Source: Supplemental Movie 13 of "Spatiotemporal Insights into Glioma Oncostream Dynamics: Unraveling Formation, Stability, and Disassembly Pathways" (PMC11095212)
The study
The authors grow mouse glioma cells in dishes where they can form oncostreams (the authors' name for bundles of aligned, spindle-like cells), film them, and test how cell density, matrix, and drugs affect the cells' organisation and movement.

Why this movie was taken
It is one of the tests of drugs acting on the cytoskeleton. GFP+ NPA cells (NRAS-G12V, p53 and ATRX knock-down; green is GFP in the glioma cells) were seeded at 2 × 10^5 on laminin-coated glass and left about 36 h to organise. They were then treated with 4 µM 4-HAP (4-hydroxyacetophenone), a compound that targets non-muscle myosin II B and C. Single panel, confocal, 20X. Stated field 425 × 425 µm (0.415 µm per pixel); no scale bar or clock in the frames seen. The supplement says 20 h and the methods say one frame per 5 min, but 150 frames do not fit both, so the timing is uncertain. No untreated control is in this file.

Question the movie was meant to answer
What happens, if anything, to the arrangement, shape and movement of the cells during 4-HAP treatment?

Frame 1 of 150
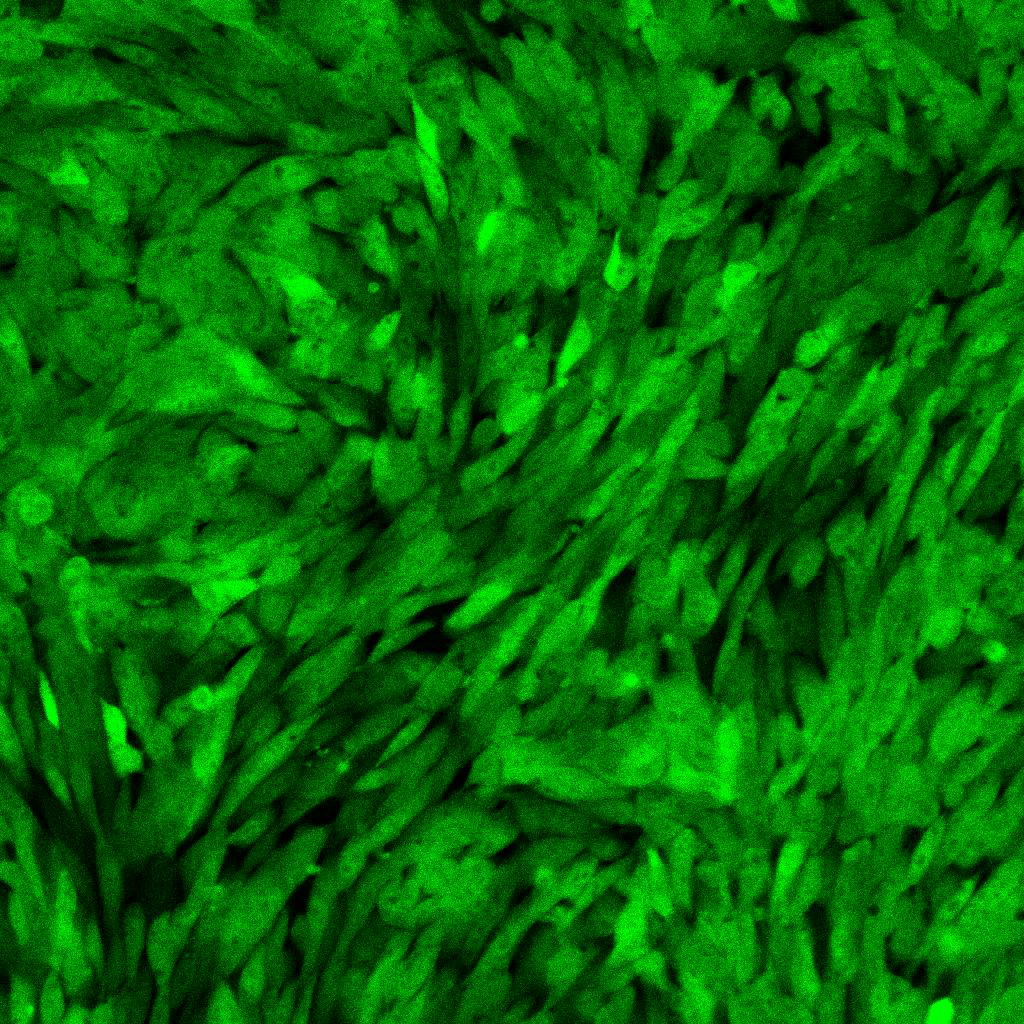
These glioma cells have already organised into a nearly confluent, locally aligned sheet, which is the state that 4-HAP will now test. Spindle-shaped cells lie side by side in a broad diagonal band across the middle of the field, consistent with an oncostream. To one side of it, larger, flatter cells curve in a swirl, and on the other the packing mixes short, broad cells with spindles. Crowded elongated cells generally align by steric contact, much like a nematic liquid crystal, while laminin gives their integrins something to pull on.

GFP fills the cytoplasm, so it outlines cell bodies but does not report myosin or actin. Brighter cells probably express more GFP or are thicker; a few compact, round ones may be dividing or dying. Dark gaps may be bare laminin or weakly expressing cells.

Non-muscle myosin II pulls on actin to set cortical tension and retract the cell rear. In other cells, 4-HAP promotes assembly of the IIB and IIC isoforms into filaments, stiffening the cortex. Here that could slow cells, shorten spindles or loosen alignment, or leave the pattern intact. One frame shows the axis of alignment but not whether cells move along it, or in which direction, and without an untreated control later changes cannot be pinned on the drug alone.

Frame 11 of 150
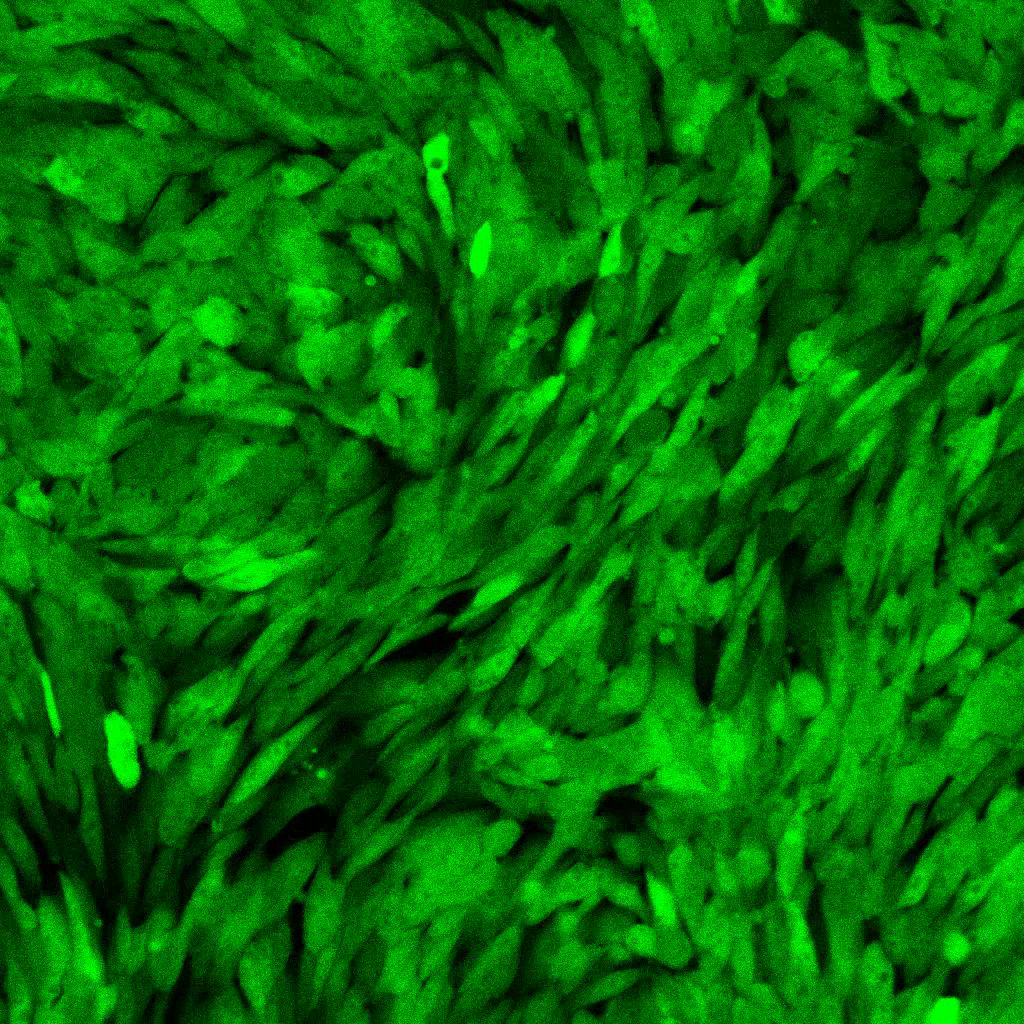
The oncostream keeps its alignment while the cells within it shift and change shape, so the pattern is maintained by moving cells rather than by a frozen sheet. The spindles still share the band's diagonal axis. Brightly expressing cells serve as tracers: several stay within about a cell width of where they started, with no common drift among them. Small gaps open at the band's edge and below the broad cells beside it, while others narrow, as expected when crowded cells slide and trade space.

The cells can still retract and remodel. One bright cell above the band has pulled in its pointed tip and now contains a dark round void, perhaps a vacuole. Near the band's lower end, an angular bright cell becomes a smooth oval late in the interval, perhaps rounding for mitosis or losing adhesion. In the swirl, a large flat cell gives way to more compact bodies.

Actomyosin therefore probably remains functional, but this ordinary-looking turnover cannot yet be attributed to 4-HAP.

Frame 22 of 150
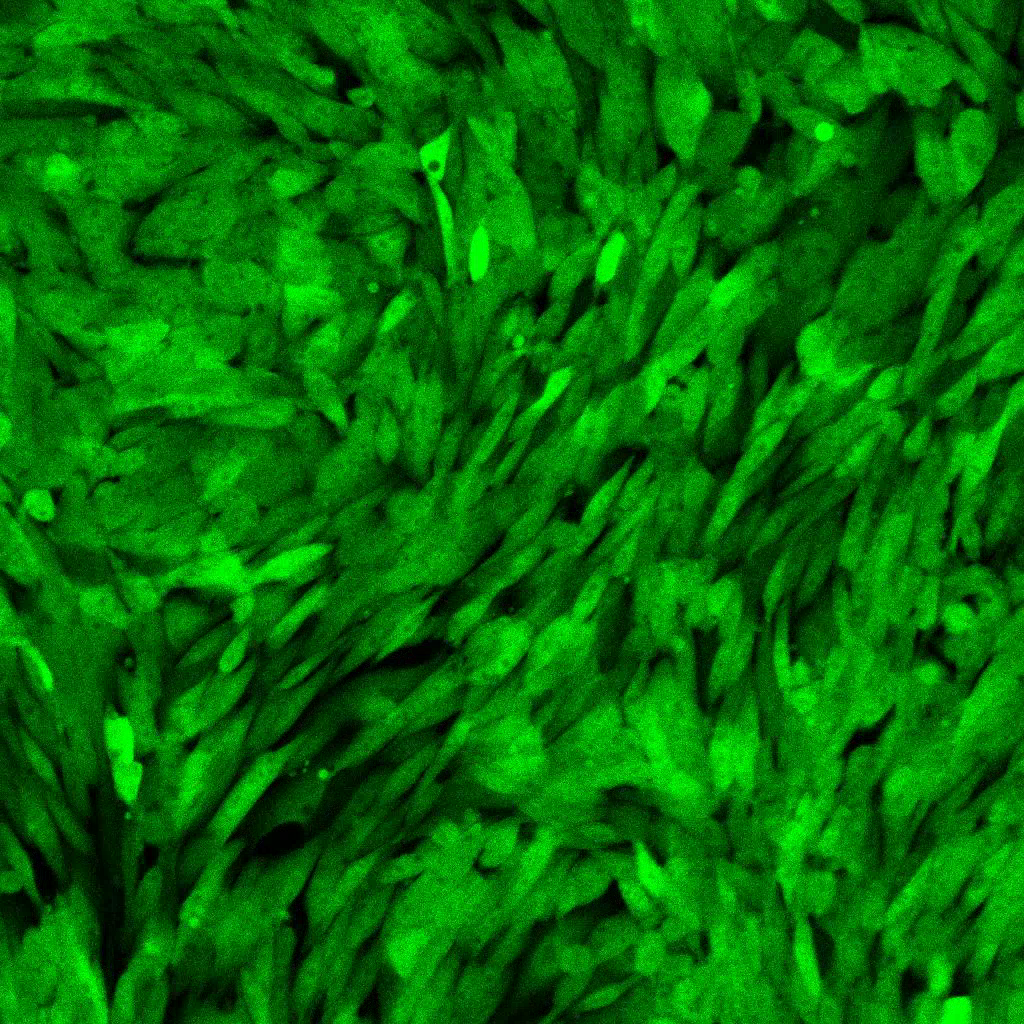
The sheet keeps its overall pattern, but the cells within it keep reshaping, and some may be dividing. The bright oval cell near the band's lower end pinches within a frame or two and ends as two adjoining bodies. That fits cytokinesis after brief rounding, but this cell already had a waist before it became oval, so a return to that shape, or two overlapping cells, is about as likely. If it is cytokinesis, enough myosin II still works to constrict a furrow; IIA, which 4-HAP is not thought to target, could contribute. A round cell among the broad cells beside the band shows a dark bar across its middle, then becomes lobed and breaks up into smaller, irregular bodies. The bar could be condensed chromosomes excluding GFP, so a blebbing division is the better guess, though death remains possible.

The bright cell with the void has drawn out a pointed end and a thinner tail, so its earlier retraction was reversible. Where the swirl meets the band, the dark pocket fills with slender cells lying closer to the band's axis, suggesting local realignment. Spindles persist, with no general rounding or arrest visible.

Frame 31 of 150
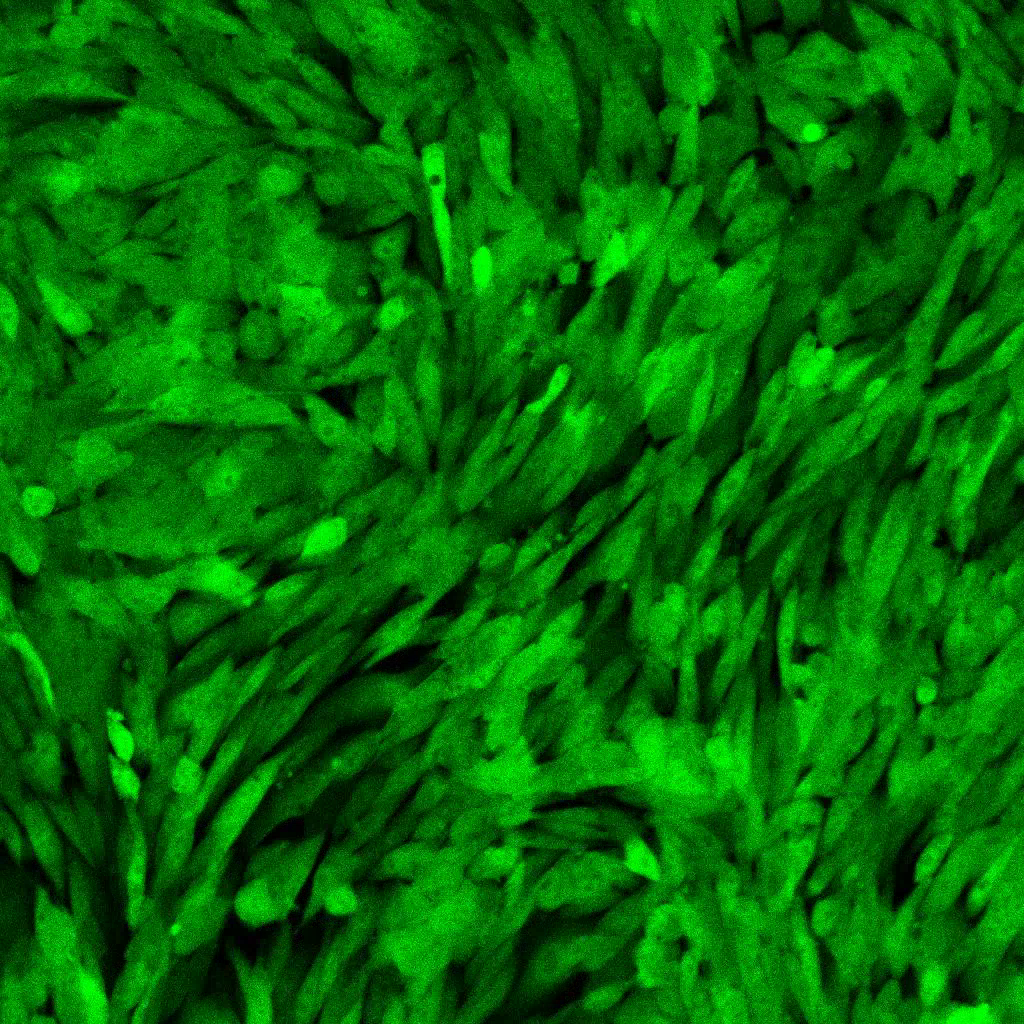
The oncostream holds its shared axis while individual cells leave and re-enter the spindle form, so alignment here does not require each cell to stay elongated. Beyond the band's upper flank, a cell stays round for about three frames and then splits into two equal round bodies. This is clear cytokinesis, so at least one cell completes division under 4-HAP. At the band's upper edge, another ball gives two small bodies at the same time and probably divides too.

Where the swirl meets the band, a bright spindle progressively retracts its taper and thickens into a compact body, probably pulling in adhesions, perhaps ahead of mitosis. Near the band's lower edge, another spindle shortens and rounds, and a second compact cell appears beside it late in the interval. The cell with the void does the reverse, its flared head narrowing toward a straight column.

The two bright bodies near the band's lower end shrink, become ragged and are parted by a thin cleft, so daughters, death and partial retraction all remain possible. Below the broad cells, slender cells now curve into an arc, suggesting local reordering. Shape control and contractility appear to persist, without clear loss of alignment.

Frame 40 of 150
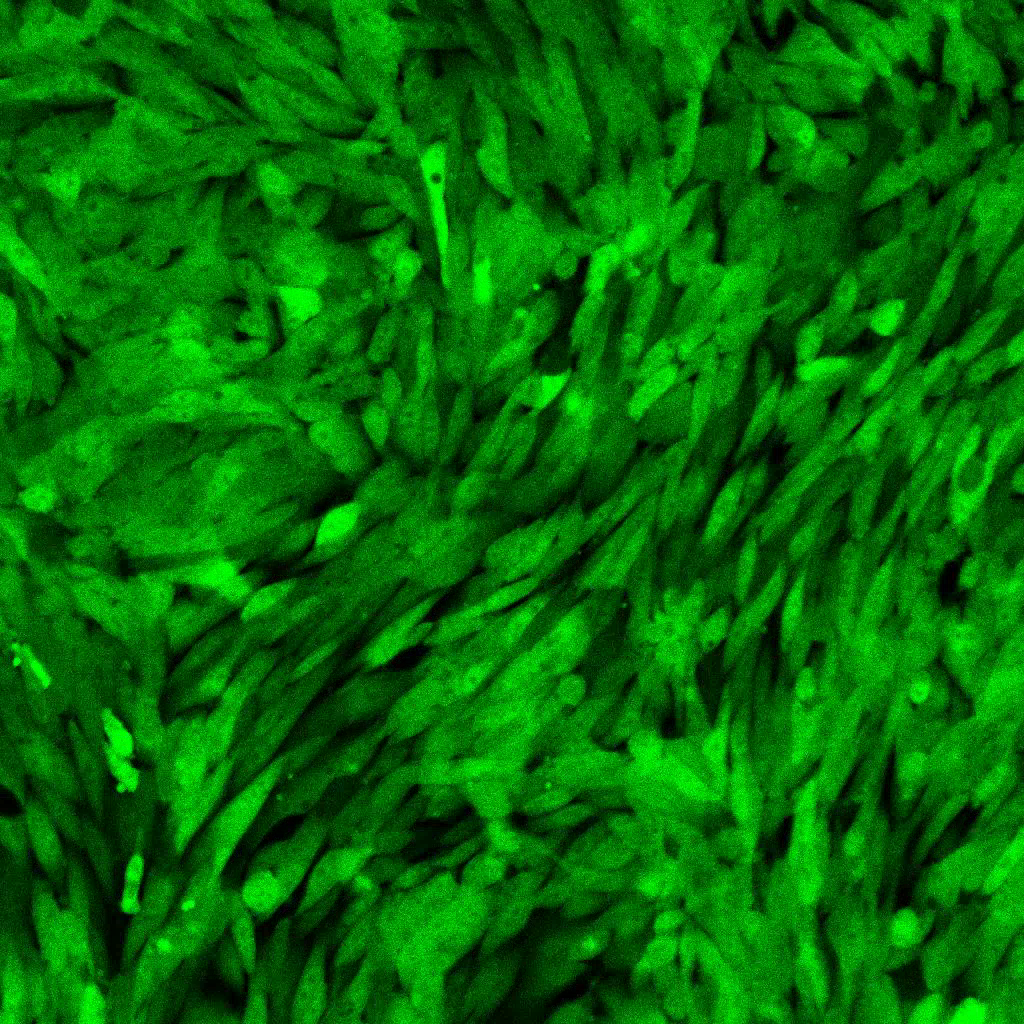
The oncostream keeps its axis while cells around it gain and lose order. Below the broad cells, the arc of slender cells dissolves as neighbours fill its gap, so that reordering was temporary; nearby, cells gather into a new straight column roughly in line with the spindles above. At the band's upper edge, a bright cell lengthens, then retracts quickly late in the interval to a crescent beside a fresh gap, as expected if its rear adhesions let go under tension. Contractility therefore probably persists.

Near the band's lower end, the two ragged bodies close up into one notched outline with a small bead at its tip. That suits one partly retracted cell, or two pressed together, better than daughters. Of two other bright slender cells there, one breaks into beads, consistent with death, while the other shortens to a compact rod. Drug toxicity, light damage and ordinary turnover remain possible.

Of the two rounded cells nearby, one stays round while the other appears to elongate again, so they were not necessarily daughters. On the lower flank, a spindle becomes a smooth ball in the last three frames, perhaps entering mitosis. The compact cell by the swirl has not divided, which weakens that reading for it.

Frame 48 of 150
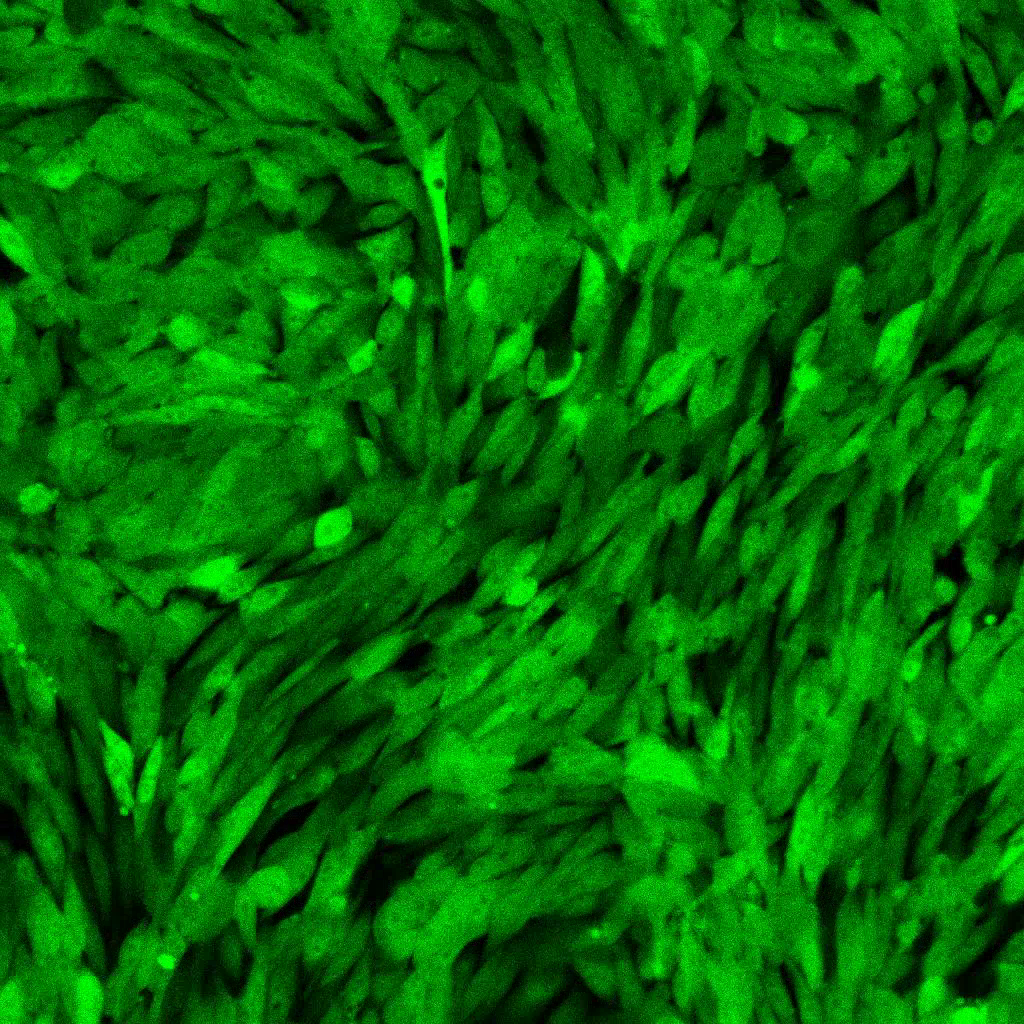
The oncostream persists while its cells divide, move and switch between rounded and elongated forms, so 4-HAP has not visibly locked them in any one state. On the lower flank, the newly rounded cell splits at the start of the interval into two separate round daughters, which flatten among their neighbours by its end. Cytokinesis therefore works here, and with it enough cortical myosin, perhaps mainly IIA, to close a furrow.

Near the band's lower end, the compact slender cell travels about 47 µm up the side of the band, well over its own length, passing the ragged body. That body regains a pointed spindle outline, so it probably survives, although a neighbouring fragment scatters into beads, consistent with death.

Within the band, a bright spindle condenses quickly into a round body late in the interval, whereas the round cell near its lower end draws out a tail, probably re-adhering. Beside the gap on the opposite flank, another compact cell lengthens and extends a thin process that later shortens.

At the band's upper edge, the retracted crescent thins into a hook around its gap. The compact cell beside the swirl rounds further but still has not divided. No clear common drift appears.

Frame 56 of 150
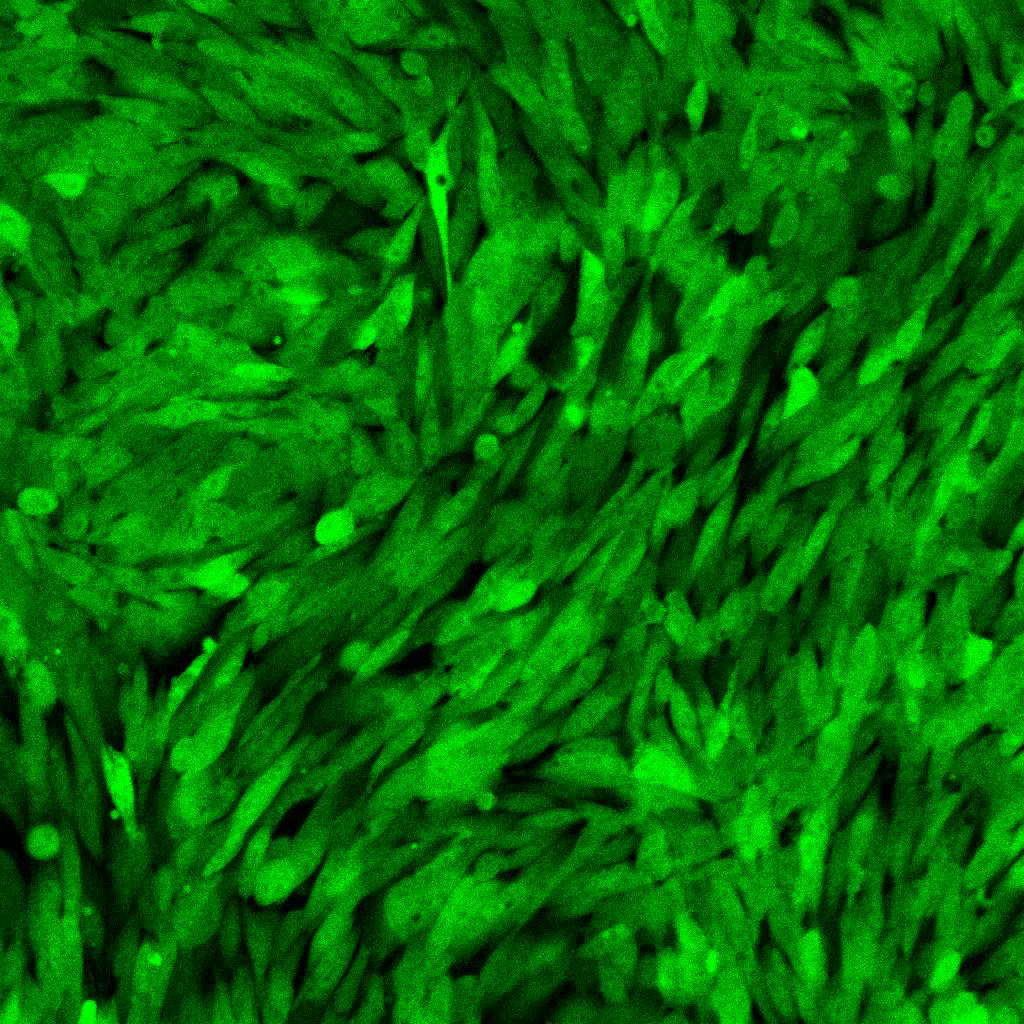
The oncostream keeps its axis while its cells trade space, gaining gaps in one place and closing them in another. Among the broad cells above the band, a gap opens where neighbours pull apart late in the interval, while the gap on the band's opposite flank closes at about the same time. Protrusion and retraction therefore both continue under 4-HAP.

The hooked crescent holds its arc, then abruptly shortens to a small wedge beside the neighbouring cell, and by the end has drawn out again along the edge of the gap. One of its attachments probably gave way under tension and then re-formed. The travelling slender cell moves on along the band, apparently jumping more than 20 µm within one frame, as expected if a stretched rear suddenly lets go.

The spindle that condensed within the band elongates again without visibly dividing, which favours reversible retraction over mitosis. Nearby, one bright cell swells into a teardrop as another narrows along the band's axis. Beside a gap near the band's lower end, a smooth round cell appears quickly; it may be rounding for mitosis, detaching or entering from another plane. The compact cell by the swirl still has not divided, so prolonged rounding or mitotic delay remains possible.

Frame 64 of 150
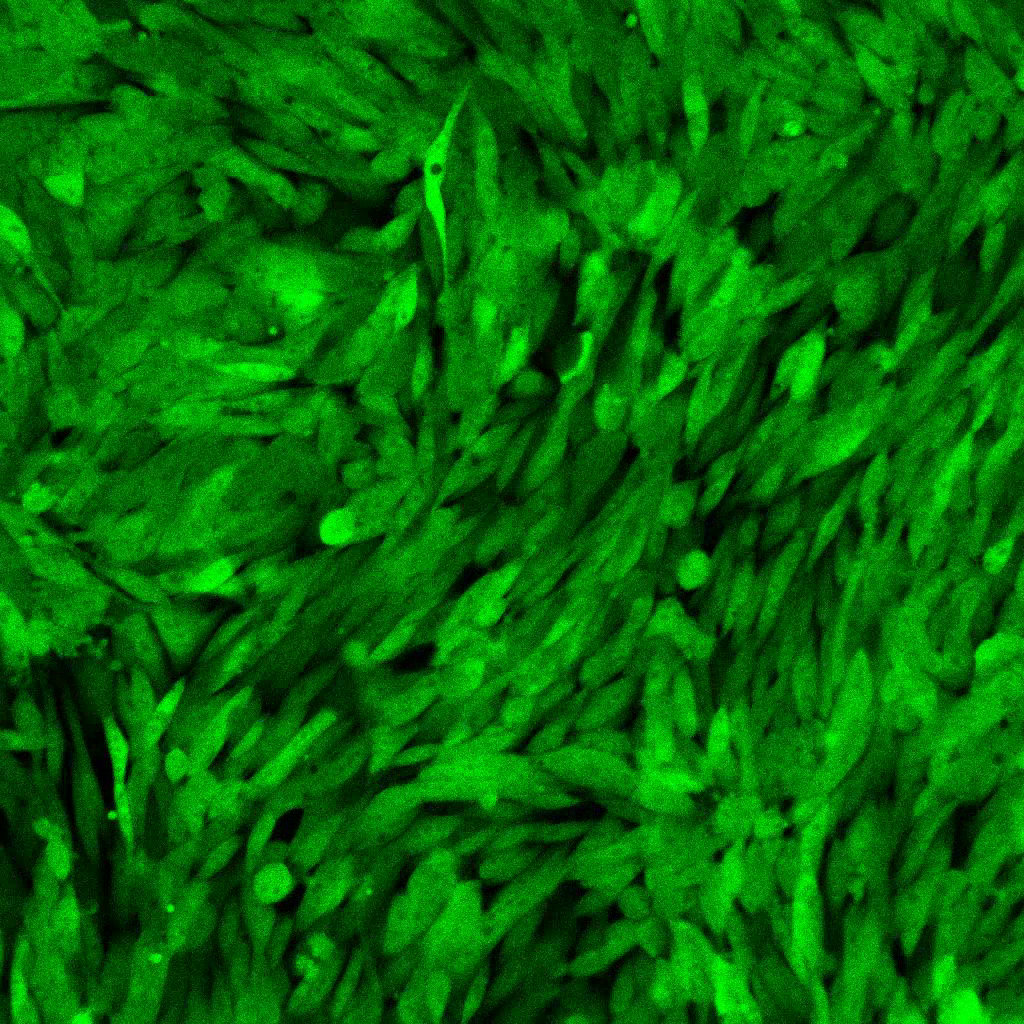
The sheet locally loses cohesion or adhesion beside the oncostream's lower end, while the band keeps its axis. Below the swirl, broad cells pull back abruptly about midway through the interval, leaving a ragged, beaded margin and slender cells spanning a new gap. Tension probably exceeded local adhesion; death of a cell at the edge could look similar. Next to the gap, a blocky bright cell draws out into a long, thin spindle, perhaps stretched or freed from its neighbours. Among the broad cells above the band, by contrast, neighbours largely refill the earlier gap.

The smooth round cell beside the lower gap lengthens, then splits into two separate blebbing bodies within about two frames. The larger body smooths and elongates along its neighbours' axis by the end, so this was mitosis and not death, and 4-HAP did not stop it. A large oval cell nearby rounds up late, and another rounds within the band. A third round cell becomes lobed, so division or blebbing death are both possible. The compact cell by the swirl remains undivided.

